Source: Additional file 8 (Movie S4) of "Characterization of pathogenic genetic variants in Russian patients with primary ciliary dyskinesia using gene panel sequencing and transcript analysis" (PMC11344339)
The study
The authors examine 21 Russian families diagnosed with primary ciliary dyskinesia (PCD), an inherited disorder of motile cilia, combining clinical examination, high-speed video of airway cells, gene-panel sequencing and transcript analysis.

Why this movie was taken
One such movie was made per proband. This one is patient PCD-#04 II1, an 8-year-old boy carrying two different variants in DNAH5 (an outer dynein arm heavy chain), c.2052+3G>T and c.3599-2A>G, one from each parent. Living respiratory epithelial cells from a brush biopsy (nasal or bronchial; not stated for this file) in saline, under a coverslip. Phase contrast, 40X objective, no fluorescent marker; image colours report no label. Recorded at 124 frames per second for slow-motion viewing; playback speed unstated. The methods mention lateral and top views. First and last frames look like different fields, so there may be more than one clip. No clock or scale bar visible in these frames.

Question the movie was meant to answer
Do the cilia on this patient's airway cells move, and if so, with what pattern, amplitude and coordination?

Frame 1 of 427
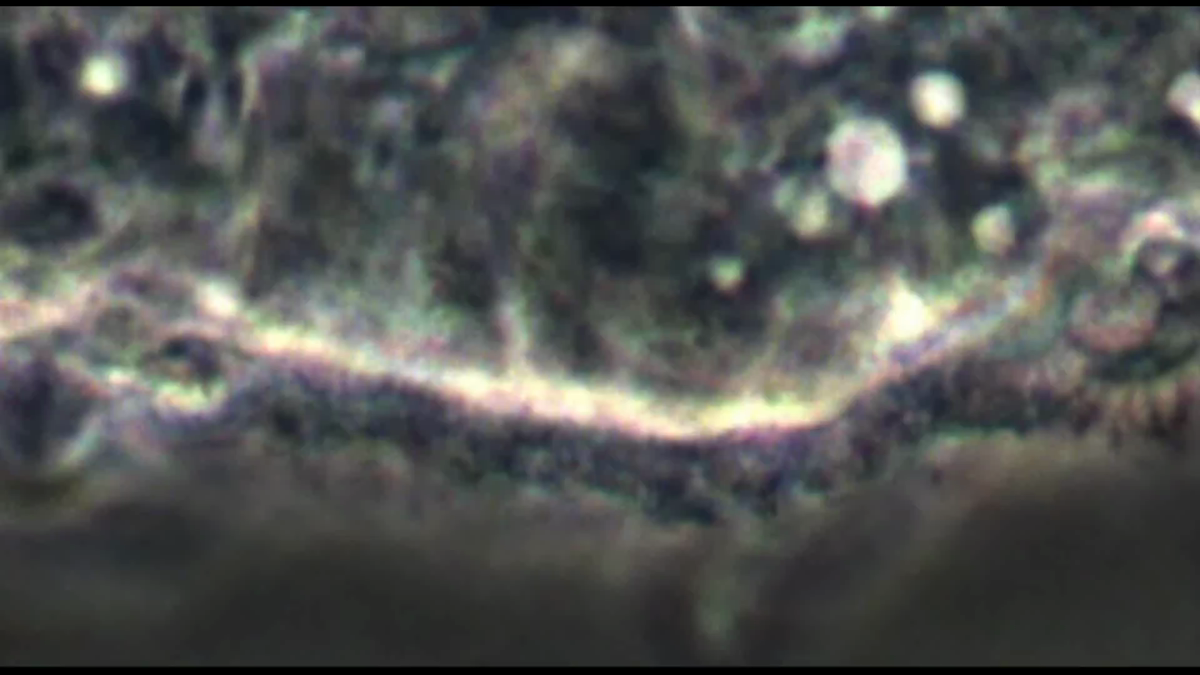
This is a living strip of airway epithelium seen side-on, with the cell bodies packed above a continuous apical border and a dense fringe of cilia projecting from it into the saline. Each multiciliated cell anchors its cilia in basal bodies just beneath the apical membrane, which probably contribute, along with a phase halo, to the sharp bright line here. The bright round bodies inside the sheet may be vacuoles or secretory granules; phase contrast alone cannot say.

In healthy airway, dynein arms burn ATP to slide neighbouring microtubule doublets, and the axoneme converts that sliding into bending. Outer arms supply most of the power and beat frequency, while inner arms mainly shape the bend. Thousands of cilia beating in coordinated waves then carry mucus out of the airway. DNAH5 is an outer-arm motor, and in other patients its loss typically leaves cilia immotile or weakly flickering. This boy's two variants lie at or near splice sites, so both may reduce functional protein.

The fringe is present and follows the border over much of its length, so these cells have built cilia; the defect being tested is in movement, not in ciliary assembly as such. One frame cannot show whether they beat, so the comparison with later frames is what counts.

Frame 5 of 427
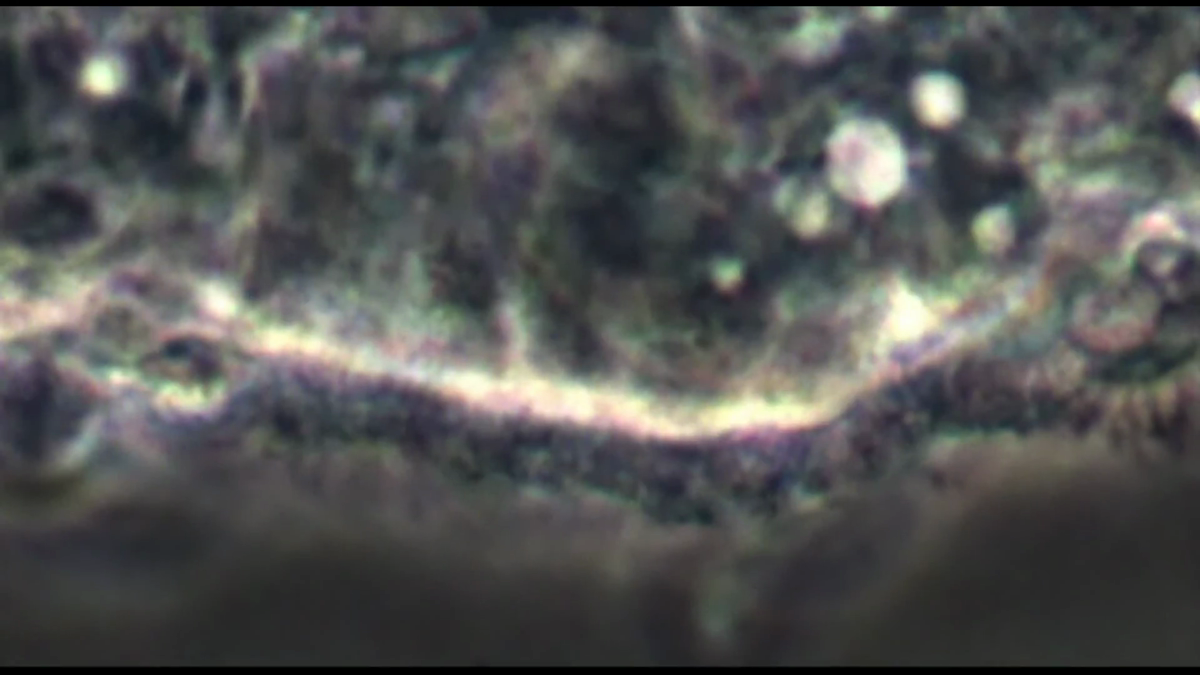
Most cilia hold their posture over these few frames: the fringe keeps its outline and thickness, and no coordinated stroke passes along the border. It is not perfectly still, though. In a few small patches, mainly at the bend of the border, the texture of the tips shifts slightly more than anything in the cell bodies, which stay put, so tissue drift is not the cause.

If each movie frame is one camera frame, about 32 ms has passed. Healthy airway cilia at body temperature typically beat at around 10 to 15 Hz, so that would cover roughly a third to half of a cycle, enough for a power stroke to displace the tips visibly along much of the fringe. So little movement therefore fits axonemes that generate weak, slow or no bending, as expected if too few outer arms are assembled to drive doublet sliding. The sample is too brief to tell slow beating from passive nudging of limp cilia.

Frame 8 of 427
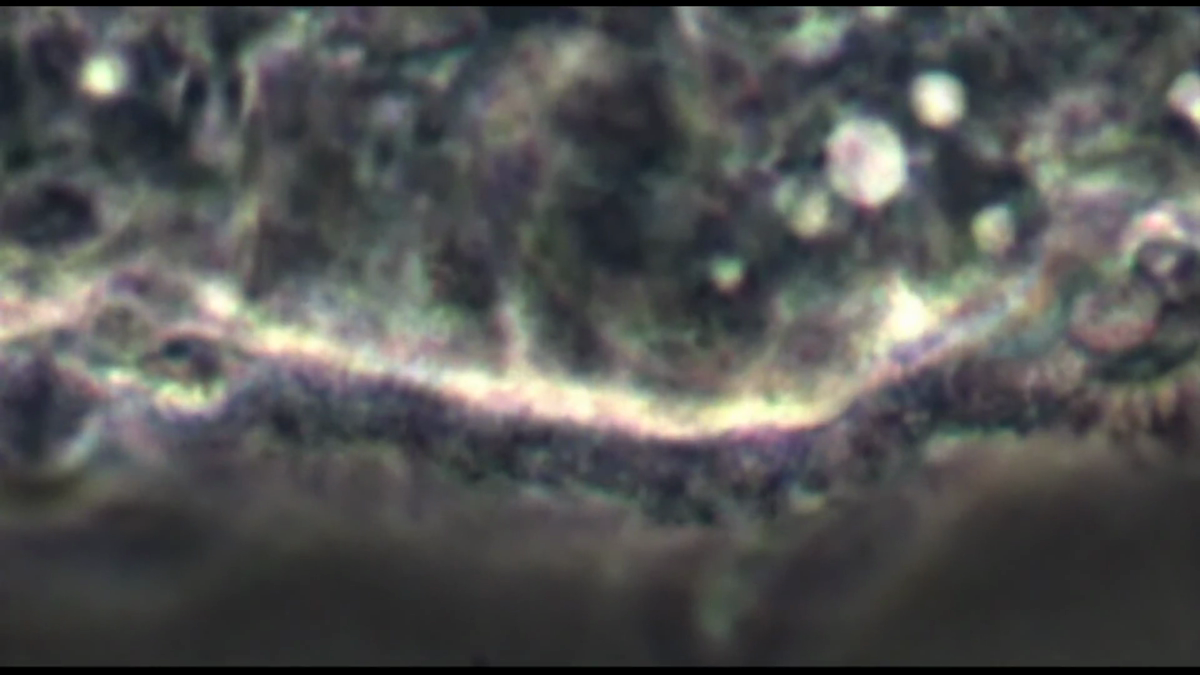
The cilia still show no normal beat: along most of the border the fringe keeps its height and ragged tip line. Small patches of tips near the bend do keep creeping, by more than the flicker seen in the cell bodies, so some cilia are shifting slowly while most of their neighbours stay put. If movie frames match camera frames, the record since the start now spans about 56 ms, over half a cycle of a healthy 10 to 15 Hz beat. A normal stroke should by now have carried the tips visibly along or away from the surface over much of the fringe, so the case for weak or absent axonemal bending is somewhat stronger.

The faint material in the saline beyond the tips stays in place, so there is no sign of fluid being driven here, though it may be attached or out of focus. Too few working outer arms would probably explain this, but cooling or brush injury can also slow cilia, and a longer stretch is needed to tell slow beating from passive shifting.

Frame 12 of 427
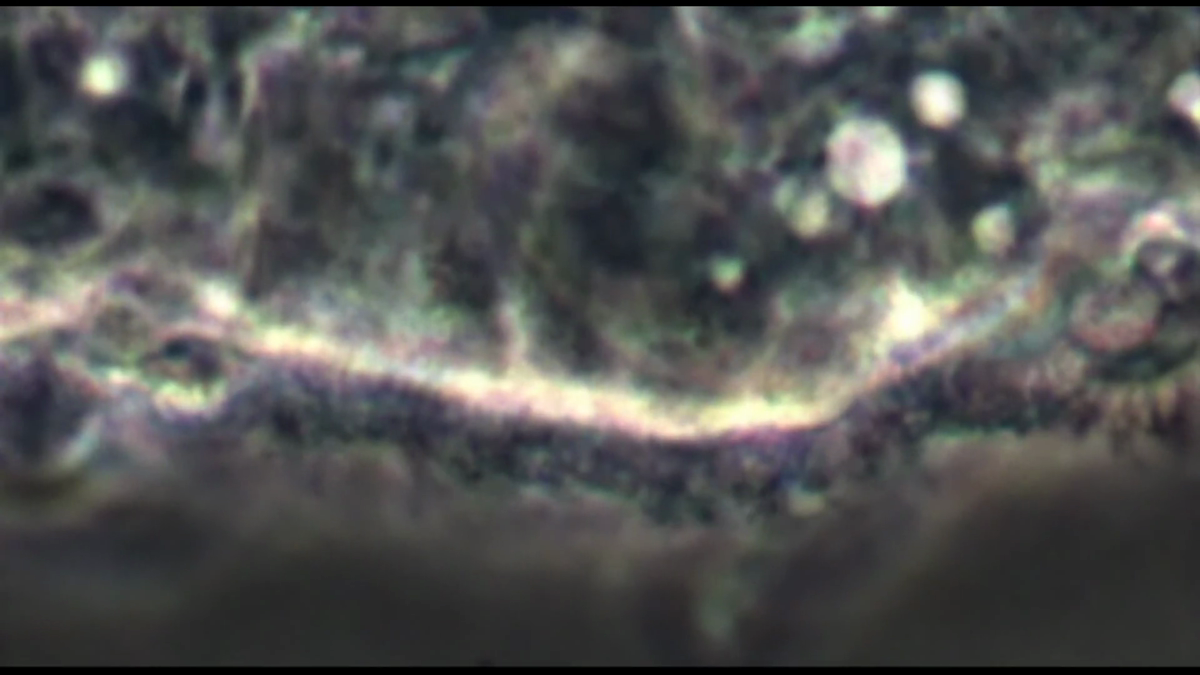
Most of the cilia remain still, and the sample is now long enough to be more telling: if movie frames match camera frames, about 89 ms has passed since the start, roughly one full cycle of a healthy 10 to 15 Hz beat. A normally beating fringe should have passed through both its power and recovery strokes. Instead the tip line holds along most of the border, while a dark tip just beyond the bend has faded from view and the tips near it have shifted slightly.

A small bright body at the ciliary tips, where the border curves, keeps its place and has become more distinct since the start. It may be mucus, or simply a bright gap that widens as dark tips lean away, so it is not a reliable independent check on stillness. The picture is of a few cilia moving slowly among many that produce no bend large enough to resolve, consistent with too little outer-arm force, although reduced movement alone cannot identify the missing motor.

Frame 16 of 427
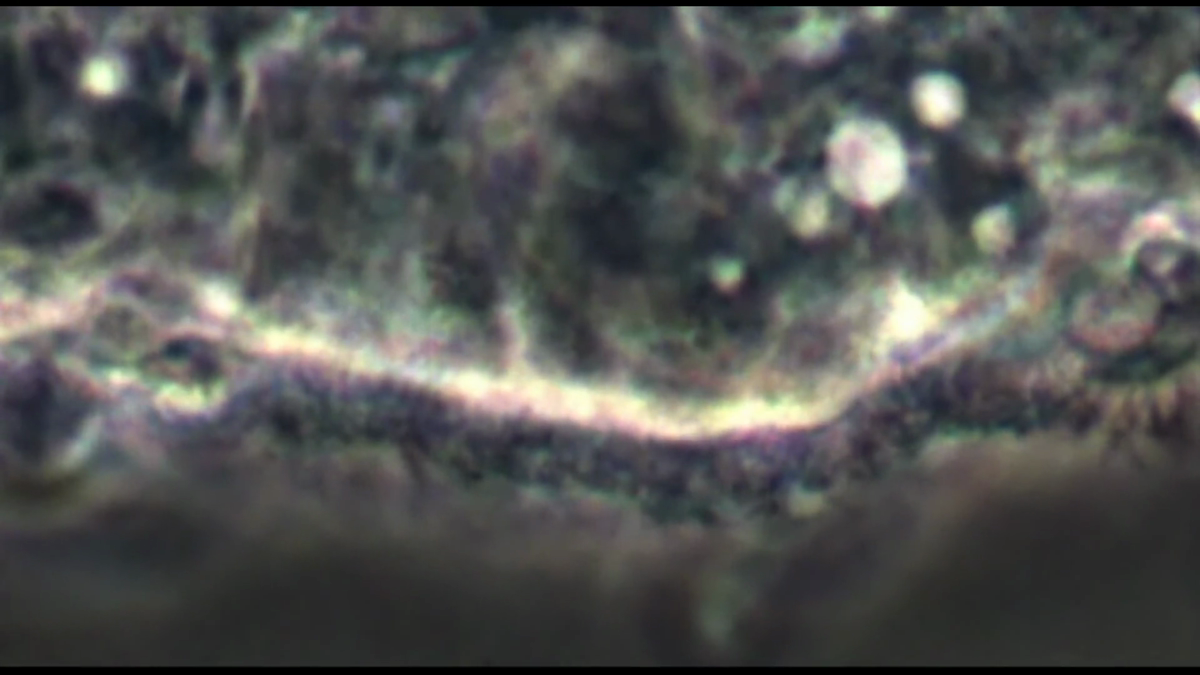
The cilia again show no normal beat, but small groups of them are moving. Near the bend, the dark tips have rearranged slightly since the start, and on the straight part of the strip one narrow patch darkens briefly, as if a cilium had flicked through it. Most of the fringe keeps its height and tip line, and the cell bodies do not shift. If movie frames match camera frames, the record now spans about 121 ms, or roughly one to two cycles of a healthy 10 to 15 Hz beat, so a normal rhythm is hard to reconcile with what is seen.

The lack of a strong beat runs along the whole visible fringe, which probably spans several neighbouring cells, rather than sitting in one patch. That argues against a single damaged cell and fits a defect shared by all the axonemes, as loss of DNAH5 would be. The scattered small movements suggest that some bending remains, though passive nudging and an effect of cooling or brushing on the whole strip are still possible.

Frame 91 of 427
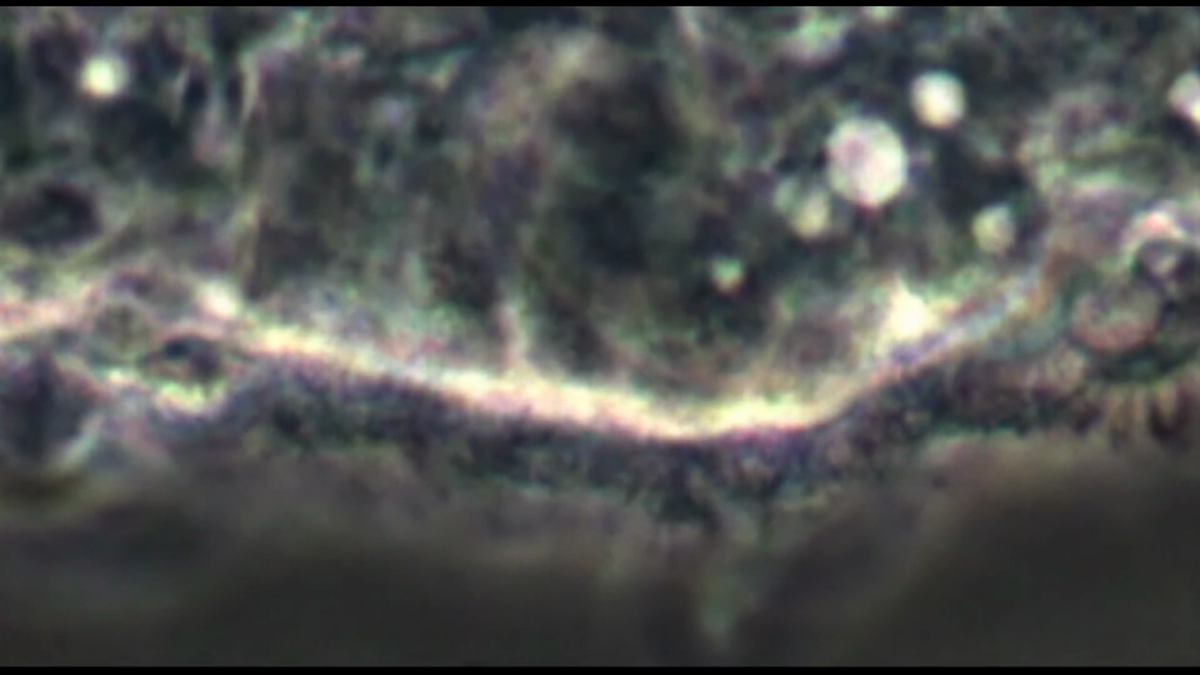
A few cilia at the bend of the border are beating, slowly. Between about frames 30 and 47 a dark tip swings outward beyond its neighbours, by a distance similar to the local depth of the fringe, then returns more quickly; by about frame 83 a second outward swing has begun at the same place. The compact bright body lodged there stretches and breaks into a streak as tips move around it. On the straight part of the strip, single tips flick briefly and at their own times. The apical border and the cell inclusions hold their places, so the cilia are moving on a stationary sheet.

If movie frames match camera frames, about 0.6 s has passed, enough for roughly 6 to 9 healthy beats at 10 to 15 Hz, while these cilia have managed one cycle and started another. A repeated swing with a slow outward and a quicker return phase is more like active bending than settling mucus. It would fit residual force, perhaps from inner arms, in axonemes short of outer arms. Most of the fringe still makes no stroke, and no wave joins the moving cilia.

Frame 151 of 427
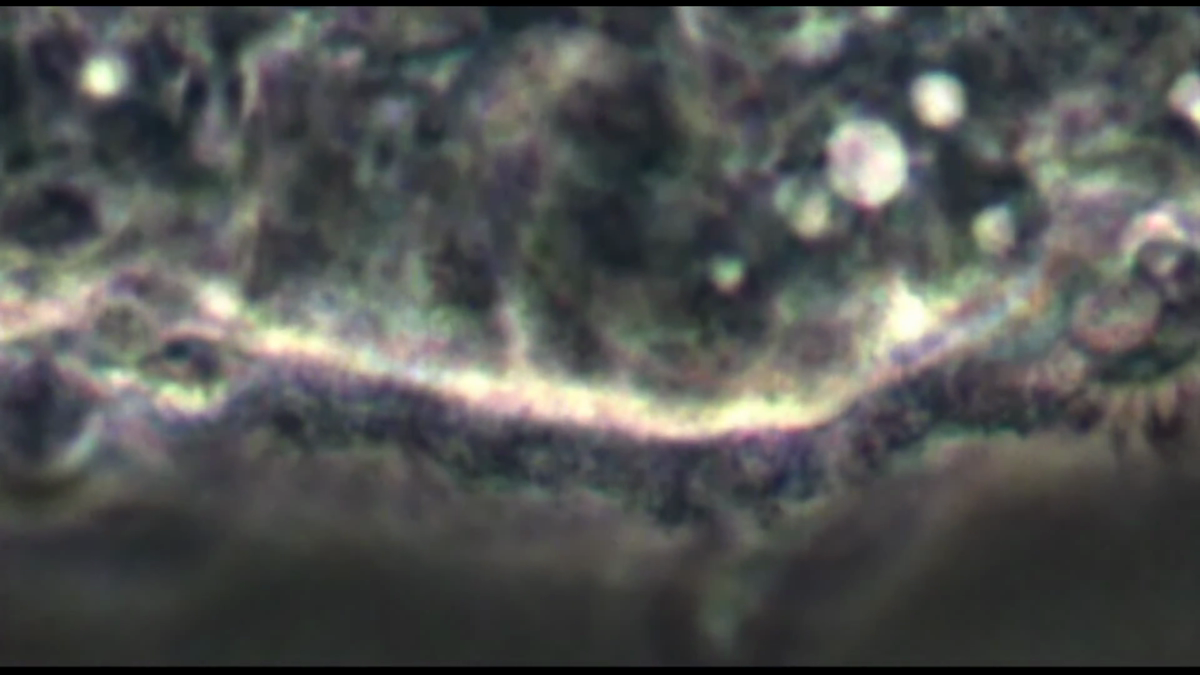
The same cilia at the bend keep cycling: the second outward swing finishes near frame 98, the tips come back by about frame 118, and a third slow outward swing runs from about frame 128 to 143 before a quicker return. Successive swings are 43 to 54 frames apart, or about 2.3 to 2.9 per second if movie frames match camera frames, several times slower than a healthy 10 to 15 Hz. While the third swing is under way, a narrow pale gap stands open between neighbouring tufts just beyond the bend, as the cilia there lean apart. On the straight part a single tip darts outward near frames 133 to 140.

Neighbouring groups move at different, irregular moments, and no wave passes between them, so even the cilia that bend are not working together. Slow beating in a minority fits axonemes running on residual motor force. The faint strand hanging beyond the tips stays in nearly the same place, giving no evidence of effective transport, though it may be tethered.

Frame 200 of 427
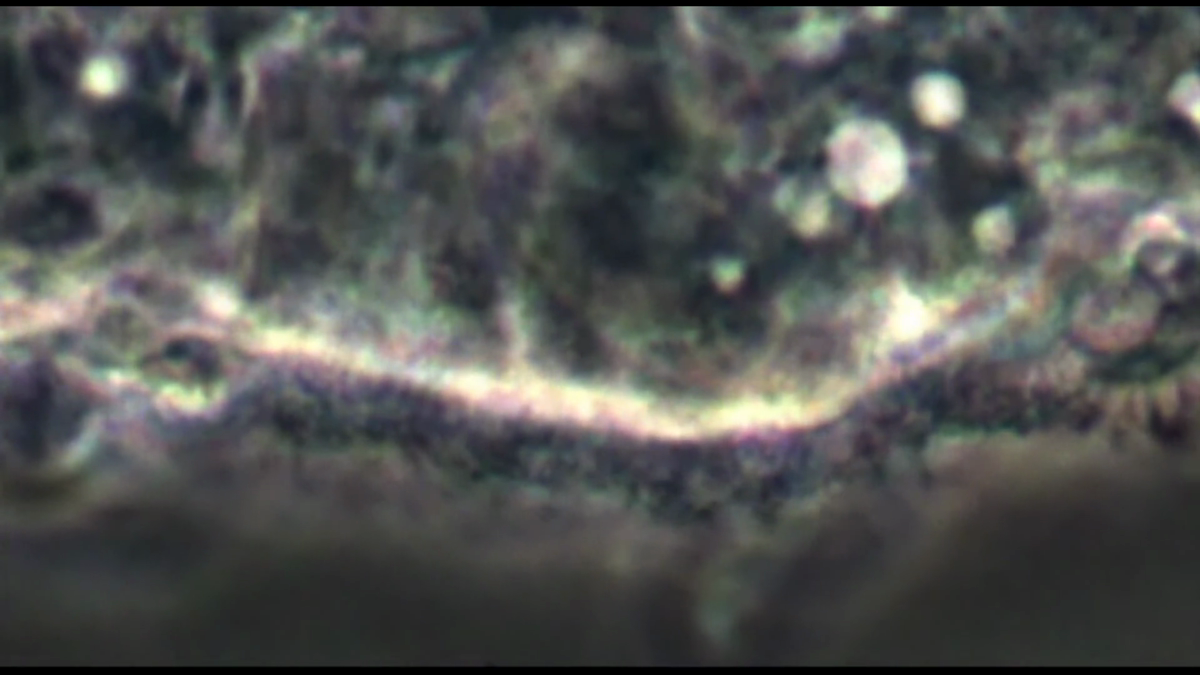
The cilia at the bend complete another slow cycle: their tips return to the fringe near frames 152 to 158, the pale gap between the tufts closes, and a fourth outward swing follows from about frame 172 to 187. Over the latest 15 or so frames another dark tip travels along the outer edge of the fringe, away from the bend. Most of the remaining strip keeps its height and outline, apart from a brief flick of a single tip on the straight part.

If movie frames match camera frames, about 1.6 s has passed, or 16 to 24 healthy beats at 10 to 15 Hz, against four outward swings here. The repetition at one place, with a slower outward and a quicker return phase, makes limp cilia drifting in the fluid an unlikely explanation for this group. In another patient with two DNAH5 variants, beating averaged 0.66 Hz and reached 5.8 Hz at most, with many cilia immotile (PMC13598022), so sparse, slow residual beating is plausible for this gene. The strand beyond the tips hangs almost where it was, so this beating does not visibly move material along the surface.

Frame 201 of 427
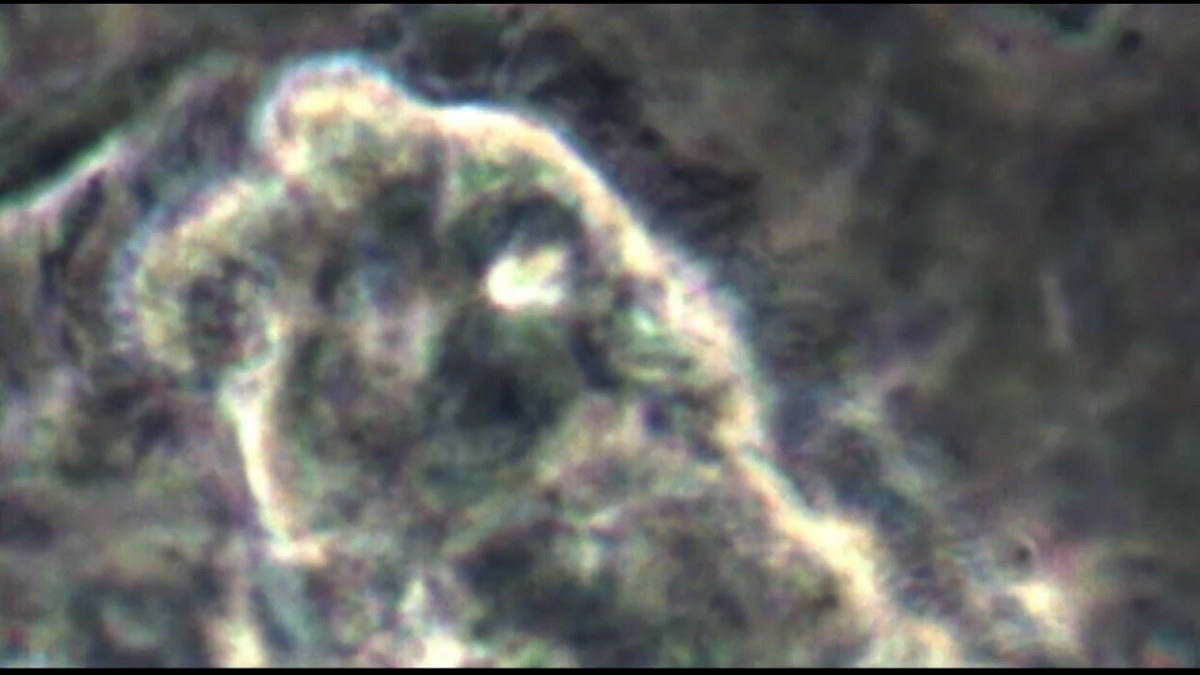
A second group of this boy's airway cells now comes into view; the recording has cut to another field, so nothing between these two frames is a cell response. These cells form a rounded, dome-like cluster with a bright, convex outer border, probably a fragment that curled up or tore free during brushing. Along one flank, dark tufts of cilia extend into the saline, looking uneven and bunched rather than forming the even fringe of the first strip. Two lobes bulge at the cluster's tip and side; they may be swollen or partly extruded cells, a sign of brushing stress, though rounded cell tops would look similar.

This field therefore also contains cells that have built cilia. It offers a separate test: if DNAH5 loss is the cause, weak or absent beating should recur here, whereas local injury in the first strip need not. One frame says nothing about motion, and timing has to restart from this cut.

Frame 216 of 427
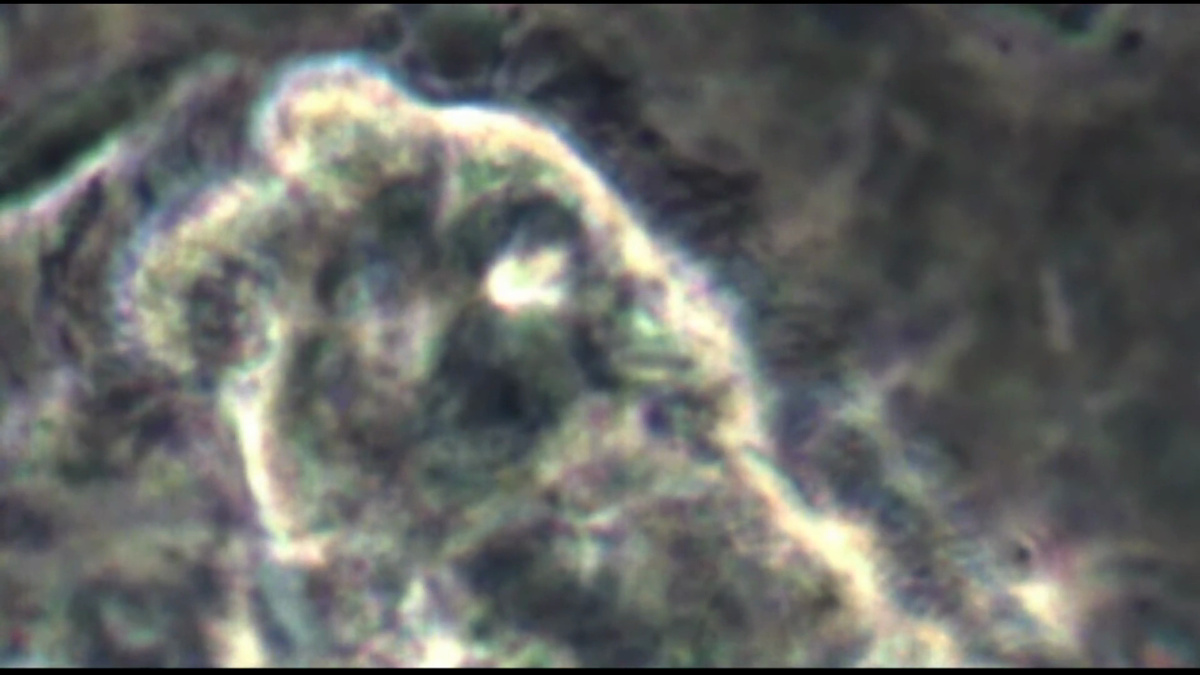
The cilia on this second cluster show no beat yet. The dark tufts along the flank keep their lean and bunching, apart from one faint strand in the lower tuft that becomes less distinct, and no stroke or wave passes along them. The side lobe, which I took as possibly swollen or extruded, carries fine, closely spaced radial striations along its rim, so it may instead be the rounded top of a ciliated cell. Those striations hold still, apart from flicker between neighbouring frames.

If movie frames match camera frames, about 121 ms has passed since the cut, or one to two healthy beats at 10 to 15 Hz. The absence of a normal beat in a separate group of cells makes injury confined to the first strip a weaker explanation and fits a shared lack of outer-arm force, as expected from DNAH5 loss. Both groups probably went through the same brushing and cooling, though, and this stretch is too short to exclude beating as slow as that at the first strip's bend, where one cycle takes about 0.4 s.

